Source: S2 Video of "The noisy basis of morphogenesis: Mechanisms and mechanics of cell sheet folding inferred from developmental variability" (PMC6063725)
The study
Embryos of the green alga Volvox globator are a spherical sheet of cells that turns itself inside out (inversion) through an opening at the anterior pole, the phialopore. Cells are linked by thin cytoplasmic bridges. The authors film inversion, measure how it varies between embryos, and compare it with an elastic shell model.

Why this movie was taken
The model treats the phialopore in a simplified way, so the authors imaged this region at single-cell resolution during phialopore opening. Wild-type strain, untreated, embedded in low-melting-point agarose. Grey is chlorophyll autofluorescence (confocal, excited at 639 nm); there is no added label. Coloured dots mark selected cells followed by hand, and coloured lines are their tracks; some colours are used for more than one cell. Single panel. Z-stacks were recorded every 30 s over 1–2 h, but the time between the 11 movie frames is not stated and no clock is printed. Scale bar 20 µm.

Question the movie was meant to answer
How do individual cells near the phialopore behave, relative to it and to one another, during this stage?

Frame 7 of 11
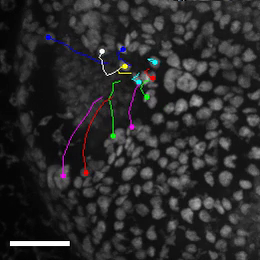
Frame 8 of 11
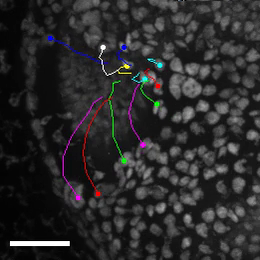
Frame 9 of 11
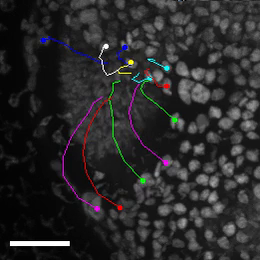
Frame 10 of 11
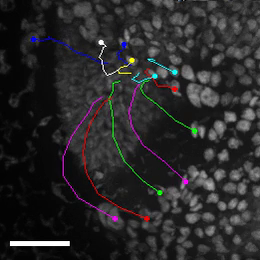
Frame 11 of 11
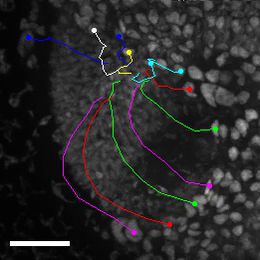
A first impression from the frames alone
Coherent jump of a whole cell group when the cleft-back link lengthens. Seen: four marked cells move together away from the fast flank, by about 2.5-4.5 µm in one step. In frames 6-9 the same cells drifted the other way, toward the large-cell side, by about 2-6 µm. The jump coincides with the cleft-back cell separating from the cells beside the large cells. So the turn of that cell noted in frame 11 is part of a group movement, not a single-cell event. Inference: the group was loaded by the retreating flank through a few links, then recoiled elastically when those links yielded (load and slip). The jump spans one interval, and a whole-embryo tilt could mimic it, but the large-cell side does not follow.

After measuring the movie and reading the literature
More than four cells move when opening widens
In one embryo, four marked cells at the edge of the opening do jump together, but most neighbouring cells that could be followed moved the same way and had begun one step earlier, so a sudden snap-back of a small linked group is not supported; the cause was not tested.

What could not be tested comes first. Bridges are invisible, depth is lost, and the movie ends at the jump. Neither elastic recoil nor peeling can be demonstrated, and this is one embryo.

Volvox globator embryos turn inside out through an opening, the phialopore. The first reader saw four marked cells on one flank jump together between the last two frames and proposed that a strained link yielded and the group recoiled.

The jump is real: 4 of 4 cells moved 2.7-4.8 µm up and left while the gap between the cleft-back cell and the opposite red rim cell went from 8.2 to 15.9 µm. But the group is larger than four and its turn earlier. Among unmarked upper-flank cells that could be matched, the number moving up and left was 4 of 18 at 8->9, 11 of 15 at 9->10, and 9 of 12 at 10->11. The flank therefore turned one step before the largest separation, then sped up about 2-2.5-fold. Cells 20-40 µm from the cleft moved about twice as far as those at 10-20 µm, in both steps (n=7 and 7, then 5 and 5). The opposite rim moved away in the same interval. This fits an ongoing retreat of the flank better than a recoil beginning at the break.

Several results limit that reading. Only 12 of 25 detected flank cells were matched in the last step, 3 of them far from the median, and none lay within 10 µm of the cleft. A flap hinged on the right would give the same gradient after a release. The acceleration does coincide with the gap, which had been widening slowly since frame 8. On the large-cell side 8 of 14 cells also moved up, against 1 of 13 before, and rightward speed rose, so part of the motion is shared. A steady posterior, outer wall and lower-right horizontal speed argue against a stage jump or long interval, without a clock to settle it.

One cell remains unusual: the cleft-back cell turned sharply from moving with the right flank to moving with the upper one. Its bright neighbour could not be tracked reliably and is not counted.

The source paper's Fig 10 ends at this frame and plots the turn, without comment found; its text raises viscoelastic behaviour and stretching or breaking bridges. Passive stretching at a continuously widening rim was already described. What is left is a small timing detail of a known process. Group load-and-slip is not supported; a local yielding event is possible but untested.

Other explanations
1. Load and slip with elastic recoil of the group (about 18%). For: same interval as the big gap step; abrupt turn of the cleft-back cell, (+2.0,-0.9) to (-1.2,-4.3). Against: flank turned one step earlier (11/15 cells). No later frame to show decay; bridges invisible.
2. Embryo shift, tilt or out-of-plane rotation as main cause (about 15%). For: 8/14 right-hand cells also move up, and the right and lower-right patches change dy by about 1.2 and 2.4 µm. Against: upper-right steady, posterior and wall steady, affine shear 0.117 against rotation -0.017. Probably contributes; tilt of the flap itself cannot be tested in 2D.
3. Dot error, stage jump or uneven interval (about 7%). For: right-hand median dx doubles in the cell-based count; no clock. Against: lower-right dx unchanged and posterior steady; unmarked cells agree with dots.

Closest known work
Nearest opened: PMC6063725: same tracks, including the turn; rearrangement and possible viscoelasticity. Not found there: flank-by-flank velocities or onset.
PMC3324393 (passages opened): V. globator phialopore "widens continuously"; rim and submarginal cells and bridges are passively stretched; rim bridges reach up to 10 µm; embryo-to-parent bridges at the anterior pole break mechanically; tension opens the phialopore. Same: tension-driven stretching at the rim. Different: no live single-cell velocities in the passages read. The 15.9 µm centre-to-centre gap here is not a bridge length.
Abstract or search opening only: PMC4685841, PMC5062935, PMC3248374 (Volvox and Pleodorina inversion, review), PMC11525174 (monolayer rupture), PMC10366990 (laser-cut recoil).
Left as new: only that this flank's retreat turns at frame 9->10 and speeds up at 10->11, in one embryo.

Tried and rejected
Matching the bright neighbour of the cleft-back cell: results varied with patch size and contradicted the eye, so it was dropped. Affine fit of the whole upper field mixes both flanks. Spearman on overlapping patches replaced by individual cells; its 10->11 rho (0.82, n=10) excludes outlying matches and is equally strong against x position (-0.83), so it cannot tell distance from the link from a hinge. Local medians around the cleft-back cell mix flanks. S1 lip-tip tracing unstable. My first reading that Fig 10 stops before frame 11 was wrong. Six searches found no stepwise rim recoil in Volvox; this is not proof of absence.

